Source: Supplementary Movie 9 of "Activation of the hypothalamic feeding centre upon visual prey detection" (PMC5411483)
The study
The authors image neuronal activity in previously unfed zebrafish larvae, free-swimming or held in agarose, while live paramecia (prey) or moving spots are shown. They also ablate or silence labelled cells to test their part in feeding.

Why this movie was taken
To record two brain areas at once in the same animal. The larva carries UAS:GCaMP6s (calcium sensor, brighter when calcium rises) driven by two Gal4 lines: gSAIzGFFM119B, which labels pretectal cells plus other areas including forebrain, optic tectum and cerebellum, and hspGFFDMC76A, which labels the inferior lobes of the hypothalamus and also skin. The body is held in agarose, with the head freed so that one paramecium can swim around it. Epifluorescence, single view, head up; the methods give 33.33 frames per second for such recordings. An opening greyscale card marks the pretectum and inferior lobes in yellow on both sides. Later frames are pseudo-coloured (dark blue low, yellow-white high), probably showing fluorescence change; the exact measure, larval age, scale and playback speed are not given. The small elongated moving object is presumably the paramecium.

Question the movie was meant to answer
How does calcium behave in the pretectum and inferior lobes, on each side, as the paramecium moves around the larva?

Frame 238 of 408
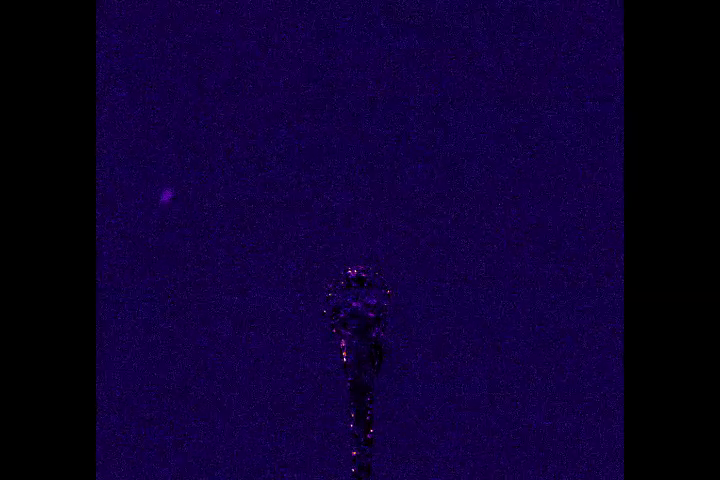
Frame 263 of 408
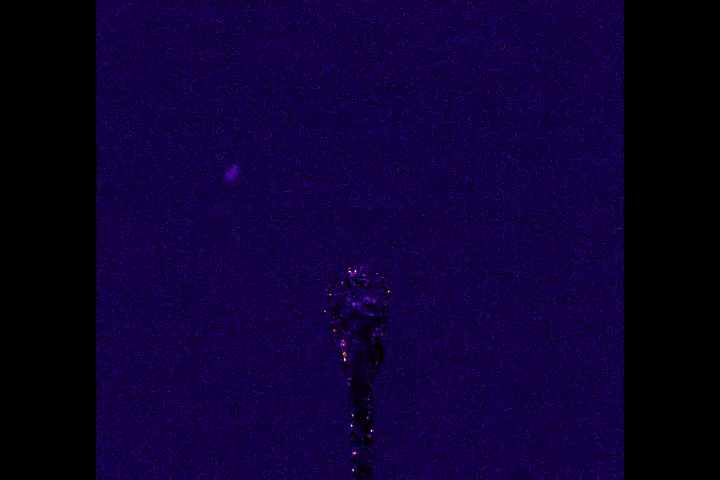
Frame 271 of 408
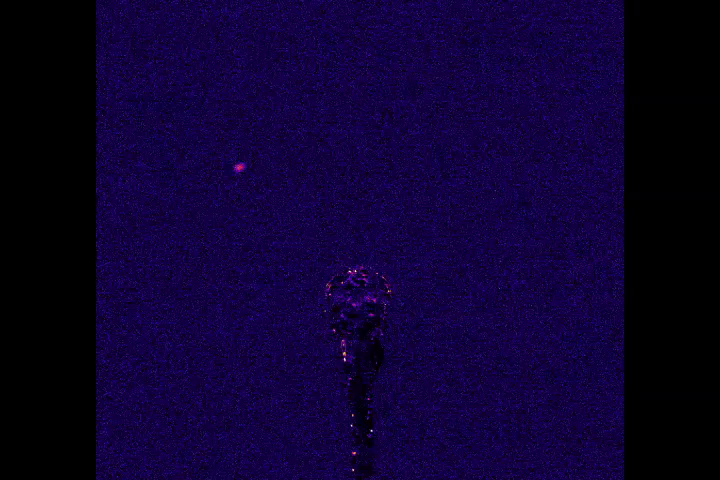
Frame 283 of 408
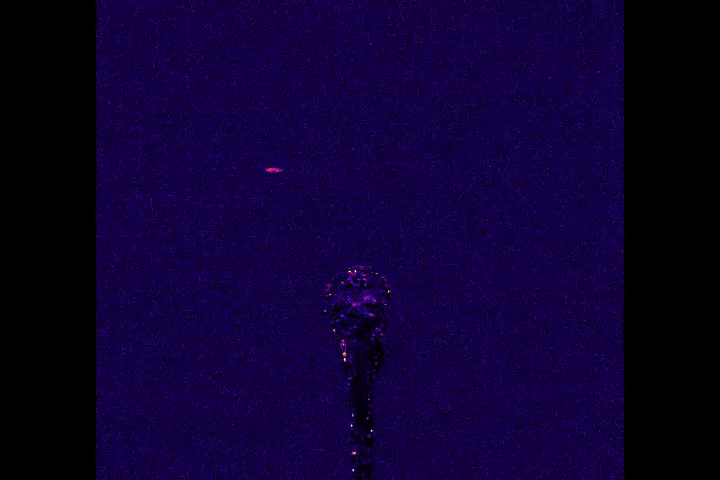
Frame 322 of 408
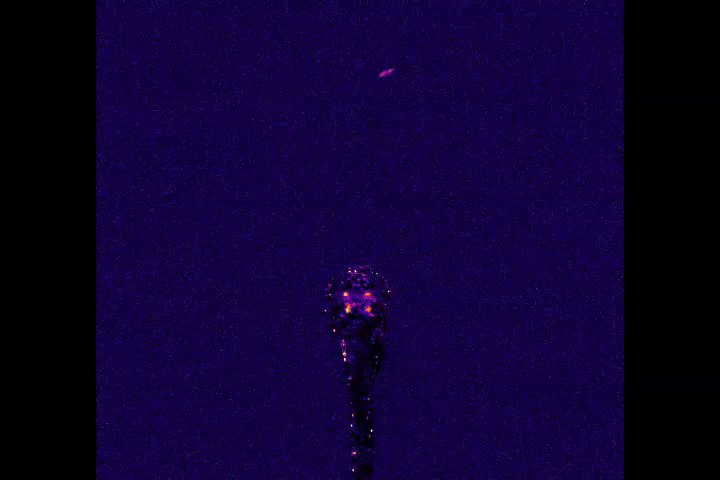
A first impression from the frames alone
The joint response starts about 20 frames after closest approach and fastest angular motion, while prey is already receding. Frames: the prey is nearest at about 287-289. Its bearing sweeps fastest around 283-291, judged from its positions in the sheets. The joint rise begins at 309-310, near the midline crossing at 311, with the prey moving away. Inference: this separates two explanations that the notes partly merge. Either frontal (possibly binocular) position triggers the response, or it is a delayed or accumulated response to the earlier near, fast pass, about 0.6-0.7 s later if movie frames match camera frames. One pass cannot tell them apart. If the frontal reading holds, an approaching or enlarging image was not needed at onset.

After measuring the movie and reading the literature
Brain response rises when prey is ahead
In one held zebrafish larva, two feeding-related brain areas lit up together as the prey crossed straight ahead while already moving away, and in five further prey passes the responses also began with prey roughly in front, sometimes before and sometimes after its nearest point.

Cause cannot be tested here: no movie stops, reverses or jumps the prey. What can be asked is where prey is when the brain response begins.

In the main movie, a held larva watches one paramecium swim in from its left, pass ahead and leave. The prey is nearest at frame 287 and sweeps fastest at 288. All four regions, the pretectum and inferior lobe on each side, begin their steep rise at 307-311, with prey almost straight ahead and receding. Control regions of hindbrain, eye and body stay flat, the colour scale is not saturated, and no repeated frame or keyframe lies at onset. One region of four does not fit a clean joint onset: the right pretectal area climbs slowly while prey is still on the left, starting before nearest approach. Most of this lies just behind the marked region, probably in anterior tectum.

The reader was right that one pass cannot separate frontal position from a delayed reply to the near pass. Five further passes in three companion movies help. Using one onset rule for whole tracks, the 20% point of the rise fell within 27 degrees of the midline in 6 of 6 passes and 14 of 14 regions. Lags from nearest approach ran from -56 to +50 frames. Two passes began before nearest approach, so a fixed delay after it fails as a general account; it remains possible for the main pass alone. Prey was receding in 4 of 6, so approach was not needed in those.

Some measurements go against a simple rule. At a stricter 10% point, 4 of 14 regions start outside 28 degrees. In the first pass of Movie 4, the right pretectum does much of its rising with prey to the side, although the traces dip abruptly there. In Movie 2, prey receding through the frontal-left field late on draws no second rise. The sector limit was set after seeing the data, passes are few, and the number of larvae is unknown.

The source paper already holds the main answer. It says prey in front evokes the lobe response regardless of movement direction and plots frontal preference in intact fish. After one-sided ablation, the intact side prefers prey about 10-50 degrees to the opposite side, so "straight ahead" may be where two side fields meet. Virtual-hunting studies also place hunting onset near or just past the midline.

Verdict: the timing is real; frontal position is the better-supported account, already published in pooled form. What remains new is a small timing detail.

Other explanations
1. Fixed delay after the near, fast pass, as a general account: about 5%. FOR: main (+20 to +24), S4 pass 2 and S5 pass 2 (+11 to +20) have similar lags. AGAINST: S2 and S4 pass 1 begin 29-61 frames before nearest approach. For the main pass alone, not excluded: about 15%.
2. Lateral evidence accumulating, then released in front: about 25% as a contributor. FOR: right-side rise with prey on the left in main (13.2 against 4.3 on the left) and S4 pass 2 (4.7 against 1.4). AGAINST: S5 pass 2 shows equal small rises (1.6, 1.6); main lobes barely change (1.8, -0.2); in main it looks largely tectal. Needs stopped or jumped spots; cannot be run.
3. Sensor and circuit lag, so the real trigger lies a few degrees before the midline in the main movie: about 60% as a modifier. S6 shows a rise within a few movie frames of the spot appearing, but for a different stimulus.
4. Eye or body movement drive: about 10%. FOR: movement at 301. AGAINST: 6 of 7 similar movements without the rise; the paper says responses need no eye convergence.
5. Video or colour artefact: under 3%.

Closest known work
PMC5411483 (source, opened): nearest. Same cells and stimulus; already reports frontal preference independent of prey direction. Left as new: only the onset times against nearest approach in 6 passes.
PMC6783268 (passages opened): hunting began most often once the spot had crossed the midline moving nose-to-tail. Differs: behaviour, another pretectal population.
PMC4386024 (passages opened): convergent saccades at median azimuth -5.56 deg for spots swept at constant speed. Differs: tectum and behaviour, not lobes.
PMC9928868 (review, passages opened): frontal detection and binocular capture zone.
PMC6884480, PMC7550190, PMC4281881: search results only, not opened.

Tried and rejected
Fixed delay as a general rule (lags -56 to +50 frames). Duplicate frames, keyframes near onset, saturation. Movement as sufficient cause. My first onset test, because its baselines were hand-chosen; with an early baseline, right pretectum, left pretectum and right lobe crossed threshold at frames 217-243 in the main movie. For left pretectum and right lobe this is small drift (their 10% points are 307 and 311); the right pretectal rise is real. S5 pass 1 nearest approach is approximate: the prey marker vanishes at frames 129-145 beside the fish.

